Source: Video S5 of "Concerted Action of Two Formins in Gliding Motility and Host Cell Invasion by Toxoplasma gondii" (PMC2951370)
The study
The authors ask what two formins (actin-nucleating proteins), TgFRM1 and TgFRM2, do in the parasite. One approach is to express a mutated formin FH2 domain, designed to pair with the parasite's own formin, fused to a destabilization domain (DD) so that it accumulates only when the ligand Shld-1 is added.

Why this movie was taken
It is one of a set of live movies of gliding on coated glass (circular, helical and twirling movements are distinguished), and belongs to the helical gliding pair. It shows a freshly released tachyzoite of the DD-F1-IR/AA line (mutated TgFRM1 FH2 domain), treated with Shld-1; Video S4 is the same line without Shld-1. Single bright-field panel, no fluorescent marker, poly-L-lysine-coated dish, 37°C, 60× objective. Recorded at 1.47 frames per second for 1 min 8 s, according to the methods. The printed clock runs only 0 to 13 sec, possibly because playback is 5X; this is unsure. Scale bar 19.2 pixels, about 5 µm at the stated 0.26 µm per pixel.

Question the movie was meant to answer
How, if at all, does a parasite with the mutated TgFRM1 domain stabilized move on the glass?

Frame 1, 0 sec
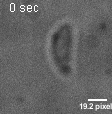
The system is a single *Toxoplasma* tachyzoite, a crescent-shaped cell that glides without cilia or pseudopods. Its motor lies in the pellicle, between the plasma membrane and the inner membrane complex. In the standard model, myosin A anchored to that complex pulls short actin filaments rearward. Adhesins secreted by micronemes at the apical end couple those filaments to the substrate, so the cell moves forward. In helical gliding, a curved cell lying on its side advances while rolling about its long axis.

Parasite actin is mostly unpolymerized, so the motor needs filaments made on demand. Formin FH2 domains nucleate and elongate filaments as dimers. Here Shld-1 should stabilize a mutated TgFRM1 FH2 domain that can pair with the parasite's own formin, testing whether gliding depends on it.

At clock zero the parasite lies on its side on the poly-L-lysine, elongated and intact, with one flank more convex than the other. This is a posture from which helical gliding could begin. It measures nearly 14 µm by the bar, about twice a typical tachyzoite, so the calibration is doubtful. One end is narrower and denser, but bright field cannot establish which is apical. Whether it is moving or merely attached cannot be told from one frame.

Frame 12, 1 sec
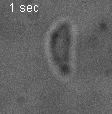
The tachyzoite does not glide over this interval: both ends and the denser narrow tip keep their places relative to the specks on the glass, within a few tenths of a micron. The convex flank stays on the same side, so the cell shows no rolling about its long axis. In other work, helical gliders move at roughly 1-3 µm per second, so even one real second should show displacement. If playback is 5X, several seconds have passed and an active glider could have covered a body length or more.

The parasite stays intact and stably seated, so it is probably adhering without productive traction. Too few usable actin filaments for myosin A would fit, as expected if the stabilized FH2 domain disables TgFRM1. However, tachyzoites also pause between glides, and poly-L-lysine can hold a cell passively by charge, so a pause this short does not yet separate a blocked motor from an idle one.

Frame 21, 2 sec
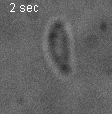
The tachyzoite now makes its first movement, a swing or partial roll without travel. The broad end shifts toward the convex flank by roughly one-sixth of a body length, while the dense narrow end stays within a few tenths of a micron of its place. Most of this happens abruptly at the end of the interval, after a long still phase. The once straight flank now bulges near the broad end, giving a more symmetrical outline, as expected if a curved cell begins to roll about its long axis; bending or pivoting in the plane could look similar.

So the parasite seems firmly held mainly at its narrow end, and "stably seated" was too strong. A weak or poorly sustained actomyosin pull, from few usable filaments, could turn the cell without carrying it forward. Equally, a loosely attached end could let go and relax or drift, needing no motor. The movement shows neither helical gliding nor a complete block.

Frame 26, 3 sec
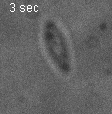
The tachyzoite swings about its narrow end and also seems to roll slowly about its long axis, still without gliding. Its axis turns by roughly 10 degrees: the broad end sweeps sideways by about one-sixth of a body length, slowly at first and fastest at the end, while the dense narrow tip scarcely moves. Meanwhile the cell loses its original curvature, so the two flanks become nearly symmetrical, and the dark granule near the broad end, probably an organelle, shifts from the once convex flank toward mid-width. A curved cell turning about its long axis would move granule and curvature together; a purely in-plane swing would change neither.

This pattern fits adhesion concentrated at or near the narrow end, with the broad end loosely held. In other work a helical glider rolls through half a turn as it travels in an arc [PMC3906025]; here roll and swing begin but the body is not carried forward, as a shortage of TgFRM1-made filaments might cause. Thermal motion or fluid drift could also swing a tethered parasite, but its axis wavered by only about 1 degree during the long still phase, which makes free jitter less likely. It is not twirling, since the cell stays lying down.

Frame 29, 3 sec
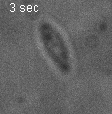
The tachyzoite keeps swinging about its narrow end and still does not glide. Its long axis turns by roughly another 7 degrees and the broad end moves about one-tenth of a body length, while the dense narrow tip stays in place. Most of the turn comes at the start, then the cell almost settles. The change of shape goes on a little further: the flank that began nearly straight is now slightly the more convex, and the granule lies a little closer to mid-width. The slow roll therefore probably continues, although the step is small.

This strengthens the case for one firm attachment near the narrow end. At the stated acquisition rate the interval is about two seconds, long enough for a typical helical glider to travel several microns. Too few TgFRM1-made filaments would explain the missing forward traction, but tight local adhesion could also hold back a working motor. The axis keeps turning in one direction, with still phases between the steps, which is not what free Brownian swinging of a tethered rod would look like. Weak motor force, or stepwise release of a strained attachment, fits better.

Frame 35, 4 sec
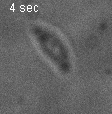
The tachyzoite again swings its free end in a step without gliding, and its new curvature deepens. The broad end wavers with little net displacement for most of the interval. It then moves about one-seventh of a body length away from the newly convex flank, fastest at the end, while the dense narrow tip stays put. The midbody shifts less than a rigid pivot would carry it. The far flank bulges, the near flank straightens and the moving end tapers.

The parasite is therefore rolling partway about its long axis, bending, or both. The granule stays close to mid-width at the moving end instead of beside its original flank, which suits a cell about halfway through a roll, but a bend or slight tilt out of focus could contribute. Such a progressive deformation is harder to attribute to simple tethered jitter, so some force generation may remain. If it does, it yields no travel yet, consistent with too few TgFRM1-made filaments or with a held tip.

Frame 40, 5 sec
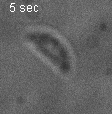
The tachyzoite now lies as a clear crescent bowed to the opposite side from the start, still held by its dense tip and still not gliding. Its free end sweeps away from the convex flank by about one-sixth of a body length, slowly at first and fastest at the end, while the dense opposite tip stays in place. The midbody hardly shifts, but the convex flank arches more and the cell looks slightly shorter end to end.

The granule crosses mid-width toward the new convex flank as the crescent deepens. The curvature and an internal landmark have thus changed sides together, starting from the opposite posture at clock zero, which favours a roll through a large part of a half turn over simple bending. A half-turn roll is the first part of a helical cycle in other work [PMC3906025], but there it accompanies an advance, and here the tip has not moved. Too few TgFRM1-made filaments for sustained traction would fit; so would a tip held too firmly to let go. The free end is now the more pointed one, so "broad end" no longer fits it, but shape alone does not show which end is apical.

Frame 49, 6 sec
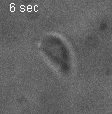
The tachyzoite now most likely lifts its free end off the glass while the dense opposite tip stays anchored, and the lifted end begins to swing back. Its visible length falls by about a quarter, slowly at first and then quickly, entirely from the free end. That end first continues its earlier sweep by a few degrees and narrows to a point; then it fades, looks blunt, and turns back by nearly 20 degrees. Subpellicular microtubules make real shortening on this scale unlikely, so tilting fits better, by perhaps 40 degrees if the cell stays stiff. A small bright spot appears at the raised edge, as it does when a cell stands up in the untreated movie.

The convex flank keeps its side, though its bow weakens. In other work helical gliders end each half-turn roll by lifting the apical end and flipping back to start a new cycle [PMC3906025]; in the untreated cell of this line the trailing end appears to lift while the leading end holds. The roll followed by this lift therefore resembles the middle of a helical cycle, run slowly and so far without travel. Rearing up also precedes twirling, but no spin is seen. Residual actomyosin force could lift the cell despite few TgFRM1-made filaments; so could flexing or passive release of a poorly attached end.

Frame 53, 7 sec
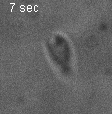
The tachyzoite stays anchored by its dense tip and carries its apparently raised free end further back, still without gliding. Its long axis turns by roughly 15 degrees, mostly in the second half of the interval, continuing the return swing, while the anchored tip barely shifts. The visible length does not fall further, so the cell seems to hold its tilt.

The body keeps its width, but its bow disappears as the once straight flank curves outward. Dense contents gather beside the convex flank at the free end, with a paler notch separating them from the other flank. A tilted, curved cell turning about its long axis would explain these changes together; defocus or curling could produce some of them. The dense patch could be secretory organelles or the earlier granule, but bright field cannot tell.

Losing the bow while raised is what a helical glider would do as it flips back to begin a new cycle. Turning on one end also resembles the start of a twirl, but a single small swing is no spin. Local motor force at the anchor could drive it even if too few TgFRM1-made filaments exist for gliding; so could elastic recoil or fluid motion.

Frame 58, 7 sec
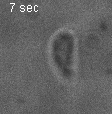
The tachyzoite reverses its curvature a second time, most likely by rolling, and its dense tip begins to move. Its convexity changes sides, back to the flank that was convex at clock zero: the notch at the free end closes first, as the separate dense patch merges into an even, rounded end, and the flanks then exchange shapes. The free end also swings roughly 10-15 degrees further in the same direction. A curved, tilted cell turning about its long axis would reverse its curvature this way, perhaps by a half turn, although bending the other way could look similar. The visible length recovers by less than a tenth, so the cell probably remains tilted.

The dense tip, nearly fixed until now, creeps outward by about one-twentieth of a body length while the flip goes on. The step is small but accompanies the rotation, so some coupling between roll and advance may survive. With the preceding roll and lift, the posture has gone through the main stages of one helical cycle [PMC3906025], far more slowly than the untreated cell, which repeats it about every 6 seconds. Scarce TgFRM1-made filaments could slow it this way; passive rotation of a tethered cell is less likely after so ordered a sequence but is not excluded.

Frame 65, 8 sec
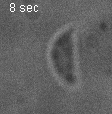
The tachyzoite most likely settles back onto the glass as a full crescent, and its dense tip advances. Its visible length recovers by nearly a fifth, gradually and mostly in the first two-thirds of the interval. The once rounded free end extends into a point, and the bowed flank stays on its new side while the opposite flank straightens. The result mirrors the crescent the cell showed before it lifted, which supports a roll of roughly half a turn, although rebending in the plane remains possible.

Most of the recovered length appears at the dense end, which moves outward by about one-eighth of a body length, while the free end hardly shifts. The body centre also moves the same way by roughly one-fifteenth of a body length. Because the cell is also lowering itself from a tilt, not all of this need be travel, but the dense tip is clearly no longer a fixed anchor.

In helical gliding the flip starts a new forward run. A small displacement following the flip fits a weak version of that, with too few TgFRM1-made filaments to give myosin A sustained traction; cell flexing or passive resettling after the tip let go could also produce it.

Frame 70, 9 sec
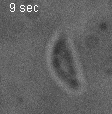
The tachyzoite now travels as a whole along its long axis, dense tip leading, while turning roughly 10 degrees. Both ends, and a dark patch beside the convex flank, move the same way by about one-eighth of a body length relative to specks on the glass, gradually and then faster near the end. The visible length hardly changes, so this is a slide rather than extension of one end, and it carries on the tip's outward movement during the flip. The convexity keeps its side, though the crescent becomes slimmer.

At the stated acquisition rate this takes about 3.4 seconds, roughly a quarter of the pace of the untreated helical cell. Residual myosin A traction on a few filaments could drive it, as could a poorly attached cell slipping. Gliding is normally apical end first, so if the slide is motor-driven the dense tip may be apical. The handedness complicates this: the convex flank lies to the right of the direction of travel and the path bends left, as in the untreated circular glider, whereas the untreated helical glider travels with its convex flank to the left. The cell is therefore either making a short circular-type arc with the dense tip in front, or slipping backward.

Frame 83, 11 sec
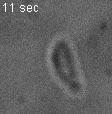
The tachyzoite does not build its slide into a sustained glide. The dense tip moves forward by only about one-fifteenth of a body length, nearly all of it in the first 2 seconds or so at the stated acquisition rate; the body then stands still for the remaining 7, in which an untreated helical glider would cover about half a body length or more. The opposite end draws in by roughly one-tenth. The convexity keeps its side, and no new roll begins.

The trailing end first stays pointed, then becomes rounded late in the interval. The pale interior also lengthens, with dense contents lining both flanks. A slight roll or renewed tilt of the curved cell probably explains this, although refocusing could contribute.

The advance that began with the flip thus lasts only seconds and ends well short of one body length. It looks like one short pull, or a slip after the anchor let go, rather than continuous traction. Scarce TgFRM1-made filaments could leave myosin A with too little track for repeated pulling. Charge-based adhesion to the poly-L-lysine could also hold back a weak motor. With so little advance, the dense tip's identity as apical remains unproven.

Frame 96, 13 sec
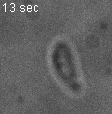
The tachyzoite comes to rest: both ends stay within a few hundredths of a body length of their places relative to specks on the glass, and the convexity keeps its side. Its outline does not change measurably. The dark granule again sits beside the convex flank at about the same distance from the free end as at clock zero, so the cell has regained its starting posture about a third of a body length further on.

At the stated acquisition rate the cell stays still for about 9 seconds. Behind it, in roughly a minute, lie one swing, two reversals of curvature with a lift between them, and one short advance. The parasite is therefore able to roll and to move, but did not repeat the sequence or sustain the advance. Too few TgFRM1-made filaments for myosin A remains a good explanation, though passive charge-based adhesion or a poorly active cell could look the same. A pause by itself proves little, since the untreated cell also stops for its last 14 seconds, after many cycles. One parasite cannot decide this without population counts.

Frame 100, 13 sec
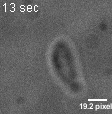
The tachyzoite stays at rest and ends the recording without gliding. Its two ends and the dense patch at the tip shift by no more than the specks on the glass do, the convexity keeps its side, and there is no sign of a new bend or roll. About 100 frames at 1.47 per second make 68 seconds, so the clock runs in 5X playback time and this pause lasts nearly 3 real seconds.

Over that minute the cell went through one slow sequence of roll, lift and flip, advanced by about a third of a body length, and stopped. The untreated cell of the same line repeats a similar sequence about every 6 seconds and travels several body lengths before it rests. The contrast fits a stabilized FH2 domain that leaves TgFRM1 making too few filaments for myosin A to pull on continuously. Actin was not imaged, however, and passive adhesion or a weakly active cell remains possible in a comparison of one parasite with one.

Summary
A *Toxoplasma* tachyzoite glides when myosin A, anchored beneath its plasma membrane, pulls short actin filaments rearward and adhesins couple them to the substrate. Formins supply the filaments. Here Shld-1 should stabilize a mutated FH2 domain that could pair with TgFRM1 and disable it.

The parasite began on its side, held near its dense tip (0-2 s on the clock). It swung its free end by about 50 degrees while its convexity changed sides and a dark granule crossed its width, which indicates a slow roll (2-5 s). It then probably lifted that end and swung it back (5-7 s), reversed its convexity again (7 s) and settled (8 s). The dense tip began to move during this second reversal, and the whole cell advanced tip first until just before 10 s. It then rested to the end.

Posture, curvature and granule position finish as they began, about one-third of a body length further on. Roll, lift and flip-back are the stages of a helical cycle in other work [PMC3906025], so the cell most likely made one slow, faltering cycle and stopped.

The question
The movie answers for one cell. With the mutated domain stabilized, the parasite is not paralysed: it swings, rolls, lifts an end and advances a little (0, 5, 6, 7 and 9 s). It makes no sustained run. The sequence took nearly 40 real seconds and net speed was about 0.03-0.07 µm per second, depending on the doubtful scale. The untreated cell of the same line, at the same frame rate, lifts and flips about every 6 seconds, moves at roughly 1.7 µm per second by the stated scale, and also rests at the end. This treated cell therefore shows slowed, abortive helical-like movement. Complete loss of TgFRM1 abolishes all three gliding modes in later work [PMC6372287], so the remaining movement may mean partial inhibition. Reduced filament assembly is a plausible cause, but actin was not imaged, and one treated and one untreated cell are not population counts.

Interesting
1. The first reversal brings no advance; the second starts it. The dense tip stays put through the roll and creeps only as the cell flips back. Traction may depend on releasing that contact. Confidence is moderate for the timing and low for the cause. Interference reflection microscopy during the flip, with and without Shld-1, would test it.

2. The final arc has unexpected handedness. Tip first, the convex flank is on the right and the path bends left, as in the untreated circular glider; the untreated helical glider keeps its convex flank on the left. Either the dense tip is apical and the cell ended in a circular-type posture, or it is posterior and the cell slipped backward. Confidence is moderate for the handedness and low for which end is front. An apical marker would settle it.

3. Several movements are abrupt after long still phases in which the axis wavers by only about 1 degree. Free thermal swinging is therefore unlikely. Filaments may form intermittently, or strain may build against sticky poly-L-lysine and then release. Confidence is low. Faster imaging on less charged coatings, with cytochalasin D and an actin reporter, could separate these.

